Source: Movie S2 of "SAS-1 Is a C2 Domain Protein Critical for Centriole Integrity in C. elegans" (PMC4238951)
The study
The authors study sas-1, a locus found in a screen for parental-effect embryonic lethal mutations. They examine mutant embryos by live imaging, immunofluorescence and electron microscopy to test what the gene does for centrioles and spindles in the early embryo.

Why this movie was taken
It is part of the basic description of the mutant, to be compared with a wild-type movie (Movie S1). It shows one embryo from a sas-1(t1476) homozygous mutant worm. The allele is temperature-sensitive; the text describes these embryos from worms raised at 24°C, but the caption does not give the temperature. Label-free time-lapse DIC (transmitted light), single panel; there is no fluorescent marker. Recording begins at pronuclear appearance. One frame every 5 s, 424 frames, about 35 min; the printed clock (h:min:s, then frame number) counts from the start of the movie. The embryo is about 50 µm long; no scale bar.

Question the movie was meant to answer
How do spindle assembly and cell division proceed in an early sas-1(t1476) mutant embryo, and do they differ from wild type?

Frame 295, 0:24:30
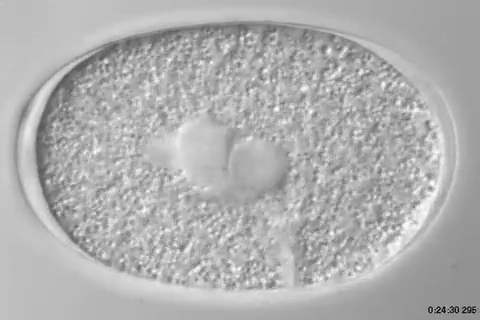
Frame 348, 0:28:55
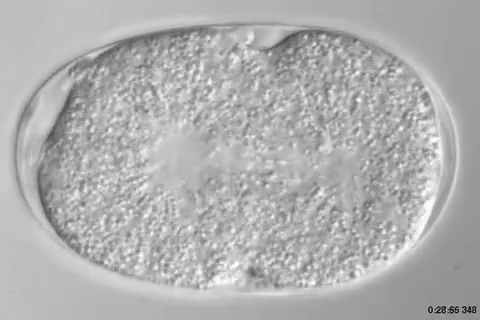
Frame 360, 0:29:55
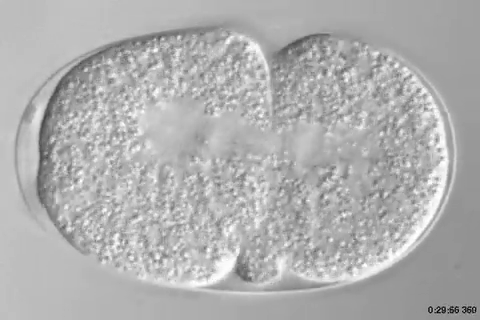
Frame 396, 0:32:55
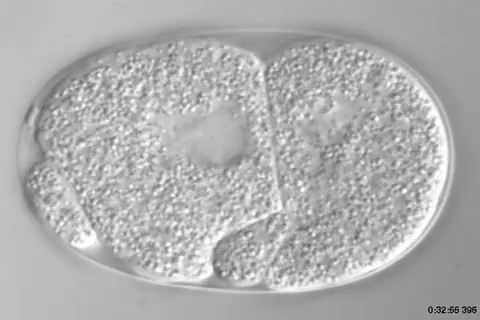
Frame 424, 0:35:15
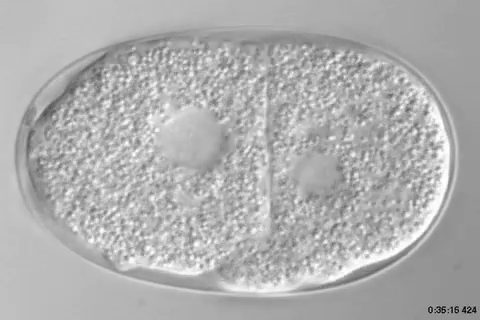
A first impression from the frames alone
The granule-filled lobe may mark a scar left by the failed first furrow. Seen: the first furrow's last remnant sits on this flank at 24:30-25:10. At 28:55-29:55 the second furrow there is double, with two indentations bracketing a lobe, and the posterior one lies close to the old remnant. The opposite flank makes a single straight furrow. The lobe ends up on the posterior side and leaves the partition kinked. Inference: leftover ring or septin material, or residual membrane, may seed a second ingression site beside the spindle-directed one. My earlier notes treated the lobe only as squeezed cortex or posterior cytoplasm.

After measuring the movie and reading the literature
A furrow-mouth bulge, probably not a scar
In one worm embryo whose first cleavage failed, the second cleavage makes a small granule-filled bulge at one mouth, but the nearest notch opens about 5 micrometres from where the old furrow was last seen, and a similar bulge forms in a second embryo where no deep first furrow was seen, so a scar is unproven and not favoured.

What cannot be tested here comes first: no movie marks the cortex, septins, anillin or myosin, and each movie is one embryo in one plane. The cause of the lobe is therefore inferred.

This sas-1 embryo fails its first cytokinesis and then divides with a bipolar spindle. The first reader saw a granule-filled lobe at one mouth of the second furrow and proposed a scar of the failed first furrow. The lobe is real (1 of 1 embryo): from frame 352 two notches bracket a bulge about 5 um wide, which later joins the posterior cell. It is also on the flank where the first furrow was last visible, to about frame 328.

The spatial link is poor. The last trace lies near x=316-320. The posterior notch opens at 269 and later reaches 282, so it is 4-6 um away, and the deep notch about 9 um. Image drift is below half a pixel. Granule tracking puts the old site at x=327-343 when the new furrow starts, but it is weak at frames 331-340 and up to 12 px off against the visible remnant. The posterior notch never becomes a partition. The opposite flank is not a clean contrast: the first furrow indented it too, and its new furrow carries a clear bleb at frames 346-352.

Other movies give mixed counts. Lobes or extra notches occur in 3 of 3 other mutant or RNAi embryos and 0 of 2 with normal early divisions, one of those only coarsely sampled. In S7, with no deep first furrow in the frames sampled, a granule-filled lobe rises over the furrow mouth. It is later, larger and joins the other cell, so it is similar, not identical. Against my reading, of 3 embryos with a failed first furrow, S4 reuses its old, never fully regressed furrow, S3 is ambiguous, and only S2 shows a clear offset. S4 shows retained membrane reused, not a hidden scar.

I favour blebbing or folding beside the true furrow (about 60%). A scar (15%) and two furrow cues (15%; known in zygotes with posterior spindles, PMC9799973) remain open. The parts of the source paper I opened (Figs 1 and 4, Table S1, text passages) score spindles and do not mention the lobe; other figures and supplements were not opened. One search found no report of a furrow memory. This is a minor, single-embryo event, most likely ordinary.

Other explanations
1. Scar of the failed furrow (ring, septin or membrane remnant seeds a second ingression), including a remnant moved out of the single focal plane: about 15%. For: same flank; S4 first furrow stays open from frames 361 to 581 and deepens again near the same place (x about 310, moving to about 293) in cycle two; S3 anterior notches near the old mouths. Against: 4-6 um offset in S2, no visible premark, granule flow carries the site the other way on balance, shallow notch, S7 lobe without a deep first furrow.
2. Two furrow-specifying cues (aster/polarity-driven anterior furrow plus midzone furrow): about 15%. For: known in this zygote (PMC9799973); S3 has separate anterior and posterior notches. Against: in S2 the notches are about 5 um apart, on one flank only.
3. Something else or undecidable by DIC, such as a neighbouring fold or extruded cytoplasm in another plane: about 10%.

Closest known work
PMC9799973 (passages opened): zygotes with posteriorly placed spindles form an anterior ectopic furrow at the boundary of high and low myosin plus a centralspindlin-dependent midzone furrow. Same: two ingressions in one cytokinesis. Differs: first cycle, two-cue cause, no earlier failed furrow, no furrow-mouth lobe in the passages read. PMC7401816 (passages opened): aster-driven polar relaxation, and cyk-4 zygotes whose furrow regresses; no re-ingression at the old site in those passages. PMC12013513 (abstract only): anillin and unilateral furrowing in the zygote. PMC6803361 (abstract only): compression-induced cortical flow. What is left as new: a one-sided lobe in the division after a failed one, in one embryo, and the reuse of a not fully regressed furrow in S4, also one embryo. I found no paper on cortical memory of a failed furrow, from one search.

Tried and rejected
Automatic ellipse fit of the shell from temporal variance failed (too large); a hand-set ellipse was used for kymographs. Granule tracking follows the visible remnant to within about 12 px up to frame 320 and is weak at 331-340. S3's near match (first-furrow mouths about x 215-248 top, 170-180 bottom; cycle-two anterior notches about 195-225 top, 170 bottom) is left as ambiguous: there are many notches, and the top one seems to move along the surface between frames 338 and 362. Tests that could not be run: ring or septin markers, other focal planes, and lobe position against old-furrow position across many embryos.

